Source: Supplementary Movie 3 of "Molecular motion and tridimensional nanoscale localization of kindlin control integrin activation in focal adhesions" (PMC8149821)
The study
The authors track single proteins in living, adherent mouse embryonic fibroblasts on fibronectin-coated glass, to learn how kindlin, a regulator of integrins, reaches focal adhesions (FAs, integrin-based contacts with the substrate) and moves in and around them.

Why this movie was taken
It films a modified kindlin-2 that lacks its Pleckstrin Homology (PH) domain and carries an added CAAX prenylation sequence, a signal for attaching a lipid anchor. It is fused to mEos2, which is photoconverted a few molecules at a time and imaged in TIRF, so bright spots are single labelled molecules. Single panel, greyscale. The movie opens with a low-resolution image, apparently the co-expressed FA marker GFP-paxillin; in the tracking frames, blue lines outline the FAs revealed by GFP-paxillin. Acquired at 50 Hz (20 ms per frame) over about 20 s, with a clock printed in seconds; played at 0.6x speed. Scale bar 1.6 µm.

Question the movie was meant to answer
How do single molecules of this modified kindlin-2 behave inside and outside the outlined FAs?

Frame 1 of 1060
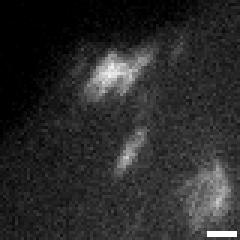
Fibroblasts grip fibronectin through focal adhesions, where clustered integrins span the plasma membrane and connect through talin, kindlin, paxillin and other adaptors to contractile actin. Kindlin-2 helps activate integrins by binding the cytoplasmic tail of their β subunit, alongside talin. Its PH domain normally holds it to membrane phosphoinositides, and in pull-down work it is also a main contact for paxillin; deleting it greatly weakens paxillin binding but spares ILK (PMC4749545), although a second paxillin contact through the F0 domain has been described (PMC9016114). Here that domain is gone and a CAAX lipid anchor should tether the protein instead, so the experiment asks what simply being at the membrane can restore. If membrane attachment is enough, single molecules should diffuse along the membrane and sometimes stop where integrins are clustered; if the PH domain does more, they may pass through adhesions without being held.

This opening image most likely shows GFP-paxillin, so it maps the adhesions but says nothing yet about kindlin. The cell has a large, paxillin-rich adhesion complex, apparently several merged or neighbouring plaques, near its margin, a slender adhesion about 3 µm long behind it, and a broader, dimmer one further inside. The elongated adhesions share a similar orientation, probably following the pull of attached stress fibres. The weak signal between them fits unclustered paxillin in the cytoplasm, and it fades away beyond the cell edge.

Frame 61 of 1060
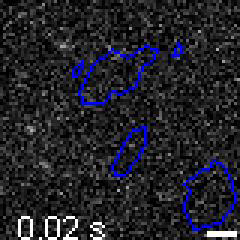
The recording now switches from the adhesion map to the kindlin variant itself, and with only a few mEos2 molecules photoconverted at a time, most of the kindlin in this membrane is dark. The paxillin-based outlines match the plaques seen before, plus two tiny adhesions flanking the large one, so the change of picture is not adhesion disassembly.

At 0.02 s, a few faint, slightly spread spots stand above the noise, mostly outside the adhesions, with a weaker candidate at the outer border of the large plaque. Such blurred spots would fit lipid-anchored molecules diffusing during the 20 ms exposure, but one frame cannot show motion or binding. Few bright spots inside the adhesions does not yet mean exclusion, because so few molecules are lit.

One spot lies where paxillin had faded out, so thin membrane may extend past the edge I inferred earlier, unless that spot is noise or glass-bound.

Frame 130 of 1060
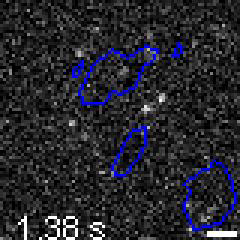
The kindlin variant clearly reaches adhesions without its PH domain. Single molecules show up both over open membrane and within the paxillin outlines, so the nearly empty adhesions at the start reflected sparse labelling rather than exclusion. One bright molecule sits almost still in the slender adhesion from 0.14 to 0.38 s and then is gone, having left, bleached or blinked.

In the large plaque, weak signal recurs with only brief gaps within about 0.4 µm of one place from 0.46 to 1.38 s. That is probably one molecule held by an integrin tail, although several passing in turn could look alike.

Outside, two behaviours already coexist. In open membrane away from the adhesions, a molecule wanders about 1.4 µm in 1 s, as a lipid anchor should allow. Beside the slender adhesion's far tip, by contrast, two spots about 0.6 µm apart barely move, one from 0.42 s to the end of this interval and the other from 0.70 s to 1.22 s. Small integrin contacts below the paxillin outline, or adsorption to glass, could hold them. At 1.38 s two compact molecules lie between the large plaque and the slender adhesion, one of them in place since 1.22 s.

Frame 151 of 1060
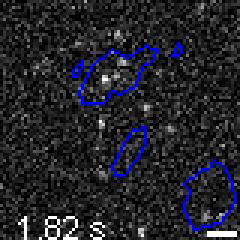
Kindlin without its PH domain now appears to be held inside the large plaque. Three sites there lie within about 1.3 µm of one another: two keep signal at 1.70, 1.74 and 1.82 s and the third, the brightest, at 1.74 and 1.82 s, each shifting little. A freely diffusing membrane protein would be expected to wander much further in 0.1 s, so brief binding to integrin tails, perhaps stabilized by ILK, is likely, though rapid exchange at a shared docking site is possible.

Stopping is again not confined to the outlined adhesions. The spot between the large plaque and the slender adhesion stays within about 0.1 µm through 1.82 s. It could mark an integrin cluster with too little paxillin to be outlined, or a molecule stuck to the glass. Just beyond the plaque's outer border, by contrast, one molecule covers about 0.9 µm between 1.62 and 1.82 s, fitting a lipid-anchored molecule diffusing there.

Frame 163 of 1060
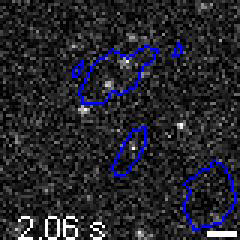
Kindlin lacking its PH domain now stalls in the slender adhesion too: a molecule appears there at 1.86 s and stays almost in place to 2.06 s, within about 0.1 µm of the site lit at 0.14–0.38 s. Its arrival could be capture from the membrane or photoactivation of an already bound molecule; the shared position hints at a preferred docking spot. Near the large plaque's outer border, signal stays within a few tenths of a micrometre, while the brightest site shifts about 0.3 µm inward at 1.94 s and settles. Both suggest binding to integrin, probably with brief unbinding or rebinding nearby, though blinking and exchange would look similar.

Along the plaque's inner edge, a molecule covers about 0.8 µm from 1.90 to 2.06 s without entering. Beyond the outer border, free diffusion is clearer still: one molecule travels about 1.5 µm from 1.62 to 2.06 s, while a neighbour moves only slowly. Other outside molecules are held: one arrives beside the slender adhesion's near tip, about 2 µm away, after moving 0.9 µm, and lingers from 1.98 s. The long-lived spot between adhesions disappears after 1.90 s, through bleaching, blinking or departure.

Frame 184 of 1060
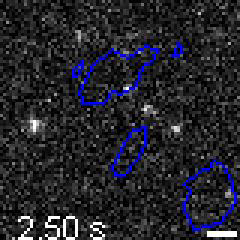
The large plaque keeps hold of a PH-less kindlin for about 0.7 s. The site first seen at 1.74 s stays within roughly 0.2 µm from 2.06 to 2.34 s, fades at 2.42 s and is gone by 2.50 s. A weaker signal near the outer border ends at 2.26 s after about 1.8 s within some 0.6 µm, the longest apparent hold so far. A lipid-anchored molecule diffusing freely should have wandered further, so binding to integrin remains likely; loss could be release or bleaching.

In the slender adhesion, signal fades by 2.18 s and returns at 2.42 s almost where it was at 2.06 s, through blinking, rebinding or a second molecule. New signal persists from 2.42 to 2.50 s at the large plaque's inner border and, weakly, in the broad inner adhesion.

Outside, mobility is mixed. The molecule near the slender adhesion stays put until 2.26 s; later signal reappears about 0.3–0.4 µm away, possibly the same molecule. The spot at the plaque's inner edge vanishes by 2.14 s. A bright molecule newly seen in open membrane at 2.42 s was probably just photoconverted.

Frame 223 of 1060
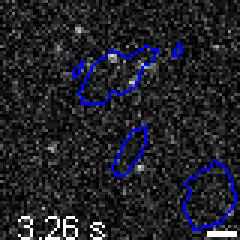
Free and held states of the PH-less kindlin now stand out side by side. The bright molecule in open membrane stays lit from 2.50 to 3.18 s, wandering back and forth over a patch just under 1 µm across, then apparently steps about 0.6 µm and lies some 1.4 µm from its start at 3.26 s. If this is one molecule, it fits diffusion on a lipid anchor, since a cytosolic protein would be expected to escape within milliseconds.

In the broad inner adhesion, signal stays within about 0.2 µm until 2.74 s, then fades. The large plaque's inner-border site is lost by 2.62 s; a site about 0.4 µm away then holds signal within 0.1 µm from 2.90 to 3.26 s, and another lights up beside the plaque's narrow end from about 2.9 s, probably through integrin binding. A molecule may also enter the plaque: faint signal lies just outside the outer border at 2.98–3.14 s, and from 3.22 s it is just inside, bright at 3.26 s. The jump in brightness leaves fresh photoconversion possible.

Outside, one spot beyond the outer border barely moves from 2.62 to 2.86 s, so brief confinement occurs there too. The slender adhesion shows no clear molecule, probably because so few are lit.

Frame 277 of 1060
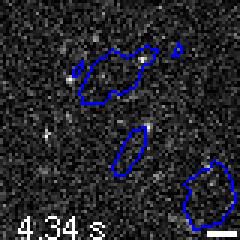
The large plaque has now held a PH-less kindlin near its narrow end for about 1.4 s. The signal that lit there about 2.9 s persists to 4.34 s, dimming at 4.18 s, while creeping roughly 0.4 µm from the inner border toward the margin side. Binding to integrin, perhaps with short hops between neighbours, probably explains this, though exchange at one site and the outline hiding part of the early signal remain possible. The other inner-border site lasts until 3.46 s and is gone by 3.62 s, a dwell of about 0.55 s.

Other encounters look shorter. A bright molecule inside the slender adhesion from 3.50 to 3.74 s sits within about 0.1 µm of the site used at 0.14–0.38 and 1.86–2.1 s, then is lost through release, bleaching or blinking; another reaches, or is photoconverted at, the adhesion's near tip from 4.30 s. The broad inner adhesion keeps one site from 3.50 to 3.86 s and another from 3.78 to 3.98 s.

Outside, signal stays within roughly 0.8 µm from 3.62 to 4.18 s, so slow motion still occurs without outlined paxillin. Between the slender and broad adhesions, a new spot stays within about 0.2 µm from 4.06 to 4.34 s. Diffuse signal beyond the plaque's outer border at 3.62 s fits faster diffusion.

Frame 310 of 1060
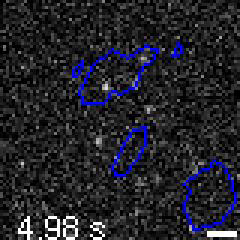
Inside the large plaque, one site has now held PH-less kindlin for about 2 s: the signal near the narrow end stays within about 0.2 µm from 4.34 to 4.98 s, with brief dips. The lipid-anchored variant can probably stay bound to integrin, but blinking, brief release and rebinding, or exchange at one site could also produce the dips. At the inner border, the site lost at 3.46 s is lit again within 0.1 µm from 4.38 s and persists, and a bright interior one appears by 4.86 s and stays to 4.98 s, within about 0.2 µm of the place held at 1.94–2.42 s. Such returns favour fixed docking spots. The slender adhesion's near tip retains signal until 4.86 s, with brief dips.

Outside, one molecule apparently travels about 1.2 µm from 4.34 to 4.62 s, as membrane diffusion predicts. Another stays within roughly 0.6 µm between the plaque and slender adhesion from 4.42 to 4.98 s, and a third lingers similarly beside a tiny adhesion until 4.78 s. Slow motion without outlined paxillin thus recurs, perhaps through small integrin clusters or membrane confinement.

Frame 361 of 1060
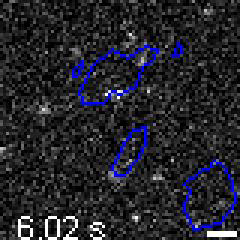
The large plaque keeps catching PH-less kindlin at the same places. The narrow-end site retains signal to 5.22 s, taking its run to about 2.3 s. It is not clearly lit until signal returns within roughly 0.1 µm at 5.90 s. Blinking of a bound molecule, or a new arrival at the same integrin-rich spot, would both explain that.

At the inner border, the other site stays within about 0.2 µm from 4.98 to 5.58 s and is still lit nearby at 5.74 s; by 5.86 s signal lies about 0.6 µm away and works along the inner border to 6.02 s. If it is one molecule, a hold is giving way to motion within the adhesion. A neighbouring border site holds signal from 5.70 to 6.02 s.

Outside, a molecule near-stationary from 5.02 to 5.42 s passes just by the slender adhesion's near tip at 5.46–5.54 s and then moves about 1.4 µm away by 5.82 s, so contact with an adhesion edge need not lead to capture. Between the slender and broad adhesions, a spot returns within 0.1 µm of the place lit at 4.1–4.3 s and stays from 5.50 s to the end of the interval. A spot straddling the plaque's corner shifts 0.3–0.4 µm inward at 5.46 s, close to localization and outline uncertainty.

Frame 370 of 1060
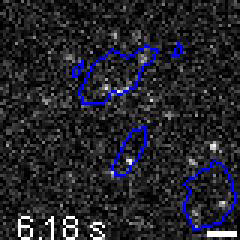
All three large adhesions now hold PH-less kindlin at once, so immobilization is not peculiar to the big plaque. In the slender adhesion a molecule brightens by 6.06 s and stays within about 0.1 µm to 6.18 s. In the broad inner adhesion, two sites about 1.7 µm apart stay in place, one of them brightening, and by 6.18 s a third spot lies about 0.6 µm from the weaker site while that site is still lit, so it is probably another molecule. The plaque's narrow-end site stays in place but flickers, favouring continued or repeated binding at one spot over chance passage.

At the inner border, the two neighbouring signals stay put until 6.14 s, so the moving molecule I described has probably been caught again, if it was one molecule. One then shifts about 0.35 µm into the plaque.

Slow molecules also occur outside. One beside the plaque barely moves until 6.14 s, then signal appears about 0.4–0.5 µm away, and two linger just beyond the broad adhesion without entering. Weak integrin contacts or membrane confinement could explain these pauses.

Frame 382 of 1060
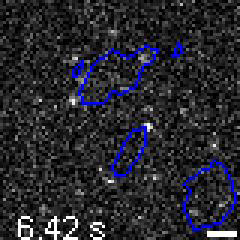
Immobilized PH-less kindlin is being lost from some adhesion sites but kept at others, and holding outside the outlines can look just as tight. The slender adhesion's molecule, bright at 6.18 s, is gone by 6.26 s. A spot just beyond the tip nearer to it, seen at 6.34 s, had already been there beside it since about 5.95 s, so it is a separate molecule and not the lost one escaping; the loss was release, bleaching or blinking. In the large plaque, the interior site and one of the inner-border pair are lost by 6.34 s, while another inner-border signal, steady from 6.14 s, dims by 6.42 s.

The narrow-end site and one broad-adhesion site keep flickering almost in place throughout, fitting continued or repeated binding to integrin.

Beyond the broad adhesion, one molecule stays within about 0.2 µm until 6.42 s and its neighbour within about 0.1 µm until 6.38 s. Such confinement is too tight for free lipid-anchored diffusion, so small integrin contacts are likely, though glass adsorption is possible. Near the plaque's outer border, by contrast, signal changes position by several tenths of a micrometre.

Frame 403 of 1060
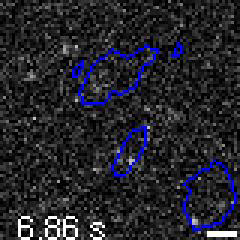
PH-less kindlin is held at one place in the slender adhesion while a second molecule moves beside it. The adhesion is empty at 6.42 s; a molecule lights by 6.54 s within about 0.1 µm of the site used at 6.18 s and stays there to 6.86 s, as docking on the same integrin cluster would predict. From 6.62 s another signal, about 0.5 µm along the adhesion, shifts to the border by 6.82–6.86 s. Because both are lit together, they are two molecules and not one hopping. In the broad inner adhesion, signal steps about 0.5 µm between 6.66 and 6.74 s, then holds near the border through 6.86 s, suggesting brief release and recapture, while a third of the way across a dimmer site stays lit throughout.

The large plaque's narrow-end site stays put until 6.82 s and is gone by 6.86 s, through release, bleaching or blinking.

At the edges, molecules can linger without entering. One just outside the slender adhesion's tip, nearest the plaque, barely moves as it dims, so weak integrin contacts there are possible, though outline uncertainty could place it inside. Another jitters by several tenths of a micrometre outside the plaque's corner. The molecule beyond the broad adhesion is lost by 6.58 s.

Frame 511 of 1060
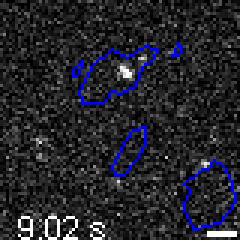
PH-less kindlin keeps being held at preferred places inside adhesions, as binding to fixed integrin clusters would predict. In the slender adhesion, the site lit at 6.86 s holds until 7.18 s and is used again, within about 0.1 µm, from 7.98 to 8.30 s, while a place near the far tip is lit from 7.58 to 8.22 s and again until 8.66 s. In the broad adhesion, three sites are lit together around 7.6–7.9 s, so they are separate molecules, each near-stationary; the dimmest has stayed in place since before 6.2 s, an apparent hold of about 2 s.

The large plaque holds signal inside its outer border from 7.14 to 7.58 s, then at an interior site from 7.74 to 8.38 s. Its narrow end lights again from 8.42 s and stays lit in place at 9.02 s. Nearby, a single molecule seen from 8.62 s shifts about 0.5 µm by 8.78 s, and by 9.02 s the signal there is exceptionally bright and two-lobed, probably a second molecule lighting beside the first.

Along the broad adhesion's border, signal moves about 1.1 µm from 8.22 s and then stays put from 8.62 s, fitting capture after diffusion. Outside, some spots also return to one place, beyond the plaque's outer border and between the slender and broad adhesions, so confinement there is not rare.

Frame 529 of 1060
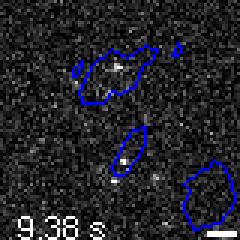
The bright pair in the large plaque now resolves into one PH-less kindlin that stays and one that is lost or moves. The two lobes, about 0.5 µm apart, persist until 9.18 s and dim at 9.22 s; the lobe on the outer side then stays within roughly 0.3 µm through 9.38 s, while the other is not seen again. At 9.30 s a signal is lit about 0.6 µm from the missing lobe, toward the inner border. Release and rebinding inside the integrin cluster could do this, though blinking or fresh photoconversion could too.

Other holds end: the broad adhesion's border signal is gone by 9.14 s after about 0.5 s, while the narrow-end site drops out and returns only weakly. In the slender adhesion, a molecule appears at 9.34 s, by capture or photoconversion.

Outside, signal recurs within about 0.5 µm of that adhesion's far tip, with dropouts. Another recurs from 9.14 s between the plaque and a tiny adhesion, straddling the outline without clear entry, perhaps repeated weak contacts at adhesion edges.

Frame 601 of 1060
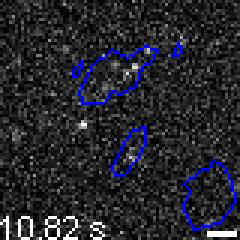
The large plaque holds several PH-less kindlins at once while the other two adhesions have few lit molecules. The signal left after the bright pair separated stays within roughly 0.3 µm to 9.86 s, fades almost to background at 10.10 s, then returns dimly near the same place through 10.82 s. At the notch in the inner border, a molecule stays within about 0.1 µm from 9.34 to 10.30 s, and signal then continues about 0.4 µm away through 10.66 s: a hold of about 1 s at one integrin-rich spot, then perhaps a short hop. Further along the inner border, another site holds from 10.18 to 10.74 s, joined from 10.42 s by one about 0.5 µm away.

At the outer border, a bright molecule inside the plaque's corner is lit only from 9.46 to 9.70 s. The signal straddling the outline nearby was already there beside it, so it is a different molecule; it moves about 1 µm outward from 9.90 to 10.50 s, which fits release from the plaque's edge.

The slender adhesion's molecule holds until 9.58 s and gives way to a spot at its border at 9.62 s, perhaps escaping. Its usual site lights again from 10.62 s. The bright molecule in open membrane at 10.82 s had probably just been photoconverted.

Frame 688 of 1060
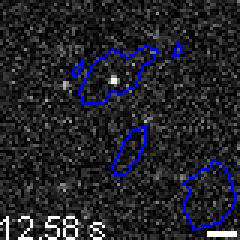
PH-less kindlin shows holding and release both inside and outside adhesions. In the slender adhesion, a molecule holds until 11.06 s, shifts about 0.4 µm and is at the border by about 11.3 s. Open membrane beyond it then contains several lit molecules: one moves about 0.5 µm between 11.34 and 11.70 s, another about 0.8 µm between 11.94 and 12.38 s, and signal reaches the broad adhesion's corner at 12.46–12.54 s. Each fits lipid-anchored diffusion, but the gaps between them and the other spots alive at the same time do not allow one journey from adhesion to adhesion to be read from them. The slender adhesion itself is lit again at 11.78–12.02 s.

In the large plaque, an inner-border site holds to 11.42 s and another, further inside, from 11.22 to 11.70 s. Both are gone by 11.98 s, while signal at the narrow tip recurs within 0.1 µm from 10.82 to 11.22 s and from 11.62 to 12.42 s. A bright molecule at 12.58 s, about 0.45 µm from the last interior site, was captured or photoconverted.

Beyond the outer border, one spot stays within 0.1 µm over much of 10.82–11.70 s, then moves off and disappears after 12.1 s. Release from a small integrin contact could explain this, which would make simple glass adsorption less likely there.

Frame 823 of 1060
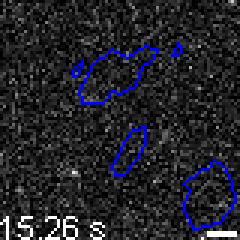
PH-less kindlin keeps returning to particular places inside adhesions. In the large plaque, the bright interior molecule is gone by 13.02 s. A site near the inner border is lit from 12.74 s and, with dropouts, until 13.90 s, within about 0.2 µm; the notch in the same border lights from 14.54 to about 14.9 s, and the plaque's corner near 14.34 and 14.82 s. In the broad adhesion, one molecule holds from 13.18 to 13.98 s within about 0.1 µm, a second, about 0.65 µm away, from 14.34 to 15.18 s, and a third from 14.98 s. The last two are lit together and so are different molecules. Fixed integrin docking sites would explain these tight holds of about 0.8 s.

Between plaque and slender adhesion, several molecules are lit, one near-stationary from 13.62 s for almost a second and others changing position, which fits diffusion with fresh photoconversion. One lingers within about 0.7 µm around the slender adhesion's nearer tip from 14.26 to 15.14 s, with no visible entry.

At 15.26 s only weak signal remains, in the broad adhesion and at the plaque's corner. The faintness probably reflects bleaching, release and sparse labelling, not a loss of binding.

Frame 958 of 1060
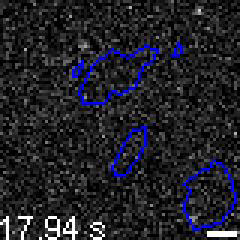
A PH-less kindlin now seems to enter the slender adhesion by moving along the membrane. From 15.46 to 15.86 s a molecule jitters between plaque and slender adhesion; at 15.98 s one lies just outside the near tip, at 16.02–16.06 s on the outline and at 16.14 s inside, and by 16.26 s it has moved some 0.8 µm along the adhesion before it is lost at 16.34 s. Successive positions are close enough to be one molecule, which would mean lateral entry and motion inside without capture, although a brief dim spell at 16.10 s leaves some doubt. A later molecule sits still near that tip from 16.98 to 17.26 s.

The other adhesions hold molecules too. The plaque's corner is occupied from 15.82 to 16.42 s and again near 17.06 s, its narrow-end site from 16.38 to 16.90 s in the usual place, and an interior site from 16.50 to 16.82 s. The broad adhesion has several holds of 0.4–0.8 s.

A molecule straddles the plaque's inner outline from 15.94 s and lies about 0.3 µm outside by 16.9–17.06 s, which could be slow release. Between slender and broad adhesions, the recurrent outside spot is lit for most of 16.30–17.82 s. Beyond the outer border, spots shift by 0.6–1 µm between samples, fitting diffusion in thin membrane better than glass adsorption. By 17.94 s only weak signal remains inside adhesions, clearest at the broad one's border.

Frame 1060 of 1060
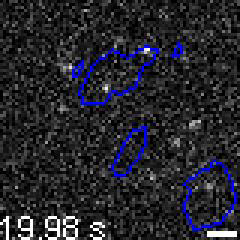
PH-less kindlin is still being held in adhesions at the end of the recording. In the large plaque, a site just inside the inner border is lit from 18.50 to 19.02 s and again from 19.78 s, within about 0.2 µm. The narrow end is briefly lit near 18.18 s; its outermost part stays lit from 19.14 s, brightening in place, while in the broad adhesion a molecule stays within roughly 0.4 µm over the same 0.8 s. In the slender adhesion, signal jitters by several tenths of a micrometre from 18.34 to 18.70 s, and its usual site is lit briefly at 19.38–19.54 s. Repeated occupancy favours docking on fixed integrin clusters, though blinking and replacement remain possible.

Outside, the spot between slender and broad adhesions is lit again within 0.1 µm at 18.22–18.66 and 19.74–19.98 s, and a tiny adhesion's edge is lit twice. Other spots shift by 0.4–0.8 µm, as membrane diffusion would.

Overall, a lipid anchor probably substitutes for the PH domain enough to allow both diffusion and immobilization. Lateral entry from membrane to adhesion looked likely once, at about 16.0–16.3 s. This movie alone cannot show whether binding is fully normal.

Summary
Kindlin-2 helps activate integrins by binding their β tails, and its PH domain normally contacts membrane phosphoinositides and paxillin. This variant should instead be tethered by a CAAX lipid anchor. The paxillin map shows a large plaque, a slender adhesion and a broad inner one, all outlined during the 20 s recording. Single molecules appeared inside adhesions by 0.14 s. The plaque's narrow-end site kept signal, with dips and a slow creep, from about 2.9 to 5.2 s, and a broad-adhesion site for about 2 s from 5.8 s. Outside, molecules wandered 1.4–1.6 µm in about 0.6–1 s, as membrane diffusion predicts. All three large adhesions held molecules at 6.18 s. A bright pair lit near 9.0 s and one of its two molecules remained after 9.22 s. At about 16.0–16.3 s a molecule apparently moved from open membrane into the slender adhesion and along it. Holds continued to 19.98 s. Integrin docking, perhaps with ILK, probably explains them; paxillin is a weaker candidate, because deleting the PH domain removes most kindlin–paxillin binding but not ILK binding, and leaves weaker localization to integrin adhesions (PMC4749545).

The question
Largely answered for this cell. Detected spots were about three to four times denser inside the outlines. Linking every 40 ms, about three quarters of inside tracks lasting at least 0.16 s stayed confined (radius under 0.15 µm), against roughly 35–45% outside, where the rest moved. In the study's companion movies measured the same way, confined tracks outside made up about 80–85% for the PH-deleted form without CAAX and 60–70% for full-length kindlin-2. The lipid anchor therefore appears to restore membrane motion, with immobilization inside adhesions retained; each value comes from one cell, with different brightness and labelling. Motion inside adhesions also occurs (5.74–5.94, 8.62–8.78, 16.1–16.3 s). Entry by lateral diffusion is likely once, at about 16.0–16.3 s, and possible at about 3.2 s; elsewhere molecules linger at edges or pass by (5.46–5.82, 14.26–15.14 s). Blinking and bleaching limit dwell times, and fast molecules are the easiest to miss.

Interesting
First, holds return to the same few places inside adhesions. Pairs of holds within 0.16 µm, at least 0.5 s apart, were about six times commoner than for randomized positions. Examples are the plaque's narrow end (2.9–5.2, 5.90–6.82, 8.42–9.30, 16.38–16.90 s) and an interior site lit at 6.18 and 19.98 s. Recurrence is fairly certain; whether it marks integrin nanoclusters with new arrivals or one blinking molecule is not. Use a non-blinking dye, and map integrin and ILK by super-resolution.

Second, a place between the slender and broad adhesions, with no outlined paxillin, held signal again and again from about 4.1 to 19.98 s within 0.1–0.3 µm. A small integrin contact, membrane confinement or a glass-bound blinking molecule could do this; confidence in the cause is low. Image β-integrin simultaneously, test an integrin-binding mutant, and use a CAAX-only probe.

Third, the molecule entering the slender adhesion was not caught there, and another left a tip without entering. Membrane contact with an adhesion may therefore not be enough for capture, with binding limited by free integrin tails. Confidence is low, from single events. Link every frame in many cells, and compare capture per entry with full-length kindlin-2.

